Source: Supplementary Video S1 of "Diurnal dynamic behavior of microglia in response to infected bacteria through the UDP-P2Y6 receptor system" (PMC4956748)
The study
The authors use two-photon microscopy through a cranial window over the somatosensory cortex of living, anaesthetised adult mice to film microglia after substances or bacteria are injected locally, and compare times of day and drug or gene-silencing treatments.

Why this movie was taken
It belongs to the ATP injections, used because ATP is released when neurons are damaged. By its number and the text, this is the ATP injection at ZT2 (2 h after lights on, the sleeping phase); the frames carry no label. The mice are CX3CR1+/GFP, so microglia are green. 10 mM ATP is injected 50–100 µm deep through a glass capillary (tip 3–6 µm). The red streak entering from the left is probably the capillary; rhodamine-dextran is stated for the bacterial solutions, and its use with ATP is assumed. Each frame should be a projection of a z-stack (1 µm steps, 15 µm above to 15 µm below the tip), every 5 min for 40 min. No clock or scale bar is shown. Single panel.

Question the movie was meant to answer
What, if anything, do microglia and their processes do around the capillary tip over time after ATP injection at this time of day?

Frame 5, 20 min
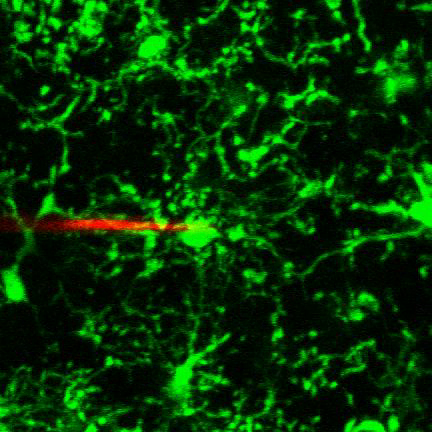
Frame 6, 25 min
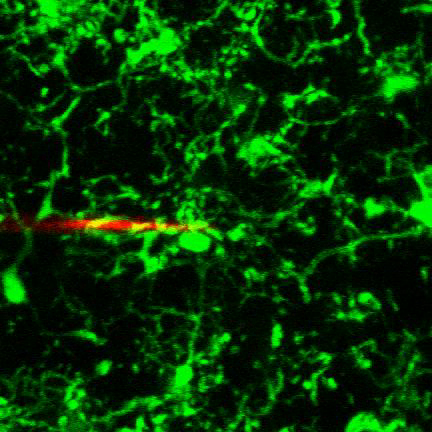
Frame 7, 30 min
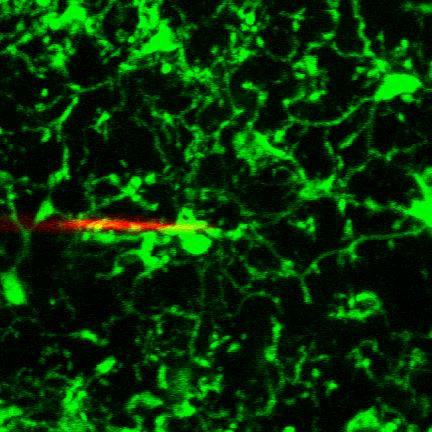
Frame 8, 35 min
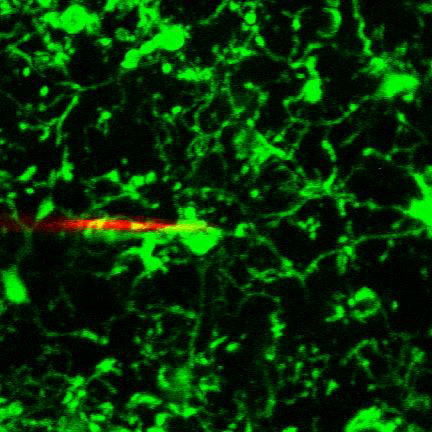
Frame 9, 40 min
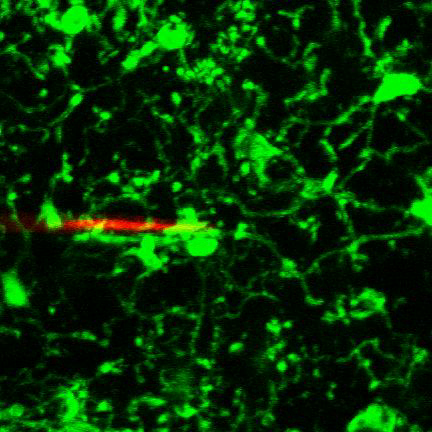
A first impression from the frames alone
Soma-like body of unknown origin stays on the tip. Seen: a bright, smooth, roughly soma-sized oval is present from 20 to 40 min where no soma lay at 0-15 min. It stays in place, becoming wedge-shaped at 35 min and oval again at 40 min, and signal crosses the capillary to a knob. Inference: it could be packed endings from several cells, a phagocytic cup or plug around the opening, a soma pulled in by its own anchored process, or a soma shifted in depth. Its constant position while other bodies continue to come and go slightly favours attachment to the capillary, but does not prove it.

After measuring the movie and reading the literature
Green lump on the ATP pipette tip
In one film of ATP injected into mouse cortex, a smooth green lump the size of a cell body appears at the pipette tip by 20 minutes and stays there to 40 minutes; the film cannot show what it is, and packed microglial process endings are only somewhat more likely than a cell body that came into view at a changed depth.

The movie cannot say what this mass is. Telling a cell body from packed endings needs unprojected, unsaturated stacks and a nuclear label; none is available, and the one shape test that could be run favours a cell body.

What is seen is firm but single: one mass, in the only ATP film at this time of day, in 5 of 5 frames from 20 to 40 min and 0 of 3 from 0 to 10 min. The spot is dark at first, holds separate endings at 15 min, and is saturated from 25 min. The separated oval covers 16-18 um2, within the range of cell bodies in the same field, and green signal crosses the capillary to a knob on its far side. Two corrections to the first reader: the oval is clearly separate only from 25 min, and its centre shifts about 2 um while the capillary stays fixed. Attachment is not shown.

Evidence for a cell body: its edge is as sharp as that of cell bodies and sharper than the packed masses in S2 and S3; 0 of 3 other movies give a smooth oval; and cell bodies in this field fade out or sharpen in place, as when the imaged slab shifts in depth. A resident cell body entering view is a serious rival, at about 35%.

I lean, at about 45%, to packed endings. Endings converge on this place one frame earlier, and occupancy near the tip then falls as the mass forms. Packed masses of other shapes form at the tip in 2 of 3 other movies, in S2 only in the last two frames, while the weak responder S4 forms none. In Fig. 5b,c, after UDP, a smooth soma-sized bulb appears on the tip, approached by processes of two cells, while neighbouring cell bodies stay in place. That is one still series with another nucleotide, judged by eye, so it supports by analogy only.

The paper prints the mass in Fig. 2c, but the passages read do not discuss it. Its response measure pools all white pixels within 40 um. The nearest paper opened, PMC7769883, already states that processes enter and clog an ATP pipette in slices. Only the smooth outline is left over, and one film cannot carry it. A cell body truly reaching the source within 20 min would be new; I give that under one in ten, since nothing tracks its approach and a lesion study describes leading-process formation only over the first hours.

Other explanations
1. A resident soma brought into the slab by axial tissue or stack shift: about 35%. For: the upper-middle soma blurs and fades (p25 243, 139, 130, 193, 60...), the bottom one is lost (243 to 80), and a soma at (396,84) sharpens in place (69 to 246); far-field correlation with frame 1 falls to 0.35, against 0.76 and 0.82 in S3 and S4; edge and size are soma-like. Against: it lands on the tip where endings had just gathered; S2 decorrelates almost equally (0.40), so decorrelation alone does not prove a shift. No haze precedes it, but that does not discriminate, because two other newcomers also lacked haze.
2. A soma actively moved or pulled to the tip: about 10%. For: soma-like size and edge. Against: no track; it would have to arrive within one or two 5-min intervals. A lesion study describes leading-process formation within the first hours, and no soma migration was seen in an acute slice model; conditions differ in both.
3. Phagocytic cup or engulfed material: about 5%. No cargo is visible; red at the tip does not accumulate.
4. Display or saturation artefact, or something else: about 5%. Clipping hides texture but does not create the mass.

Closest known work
Nearest: PMC7769883 (opened, passages read): cortical slices, ATP puffed from a micropipette. Same: processes converge on the tip within about 30 min, enter it and 'clog the pipet'. Differs: slice, not living mouse; no smooth soma-sized oval in the passages read. What is left as new: only the smooth oval outline in one film, which is not enough for a claim.
PMC13476746 (opened, passages read): soma migration to cortical laser lesions, sampled every 4 h for 72 h; leading process in the first hours. Differs: lesion and far slower sampling.
PMC4916329 (opened, passages read): processes wrap swollen axons in slices; no soma migration observed. Differs: neuronal stimulus, no ATP pipette.
PMC10929239 (opened, passages read): no close match.
PMC6916289 (not opened; abstract only): purinergic control of targeted process motility; lead only.

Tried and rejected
Pre-arrival haze as a test of axial entry: rejected, since two other newcomers also lacked haze. Size: does not separate soma from packed endings, because the S2 tip mass is 21-30 um2. Far-field decorrelation as proof of slab shift: weak, because S2 decorrelates similarly. Red at the tip as a sign of uptake: no build-up. Lateral drift: negligible. Edge sharpness: came out against the favoured reading; weakened, not cancelled, by comparison masses that are larger and lobed, by few or scattered rays on them (5, 14, 33 and 41), by using only the oval's lower arc, and by clipping. The Fig. 5 bulb was judged by eye only.

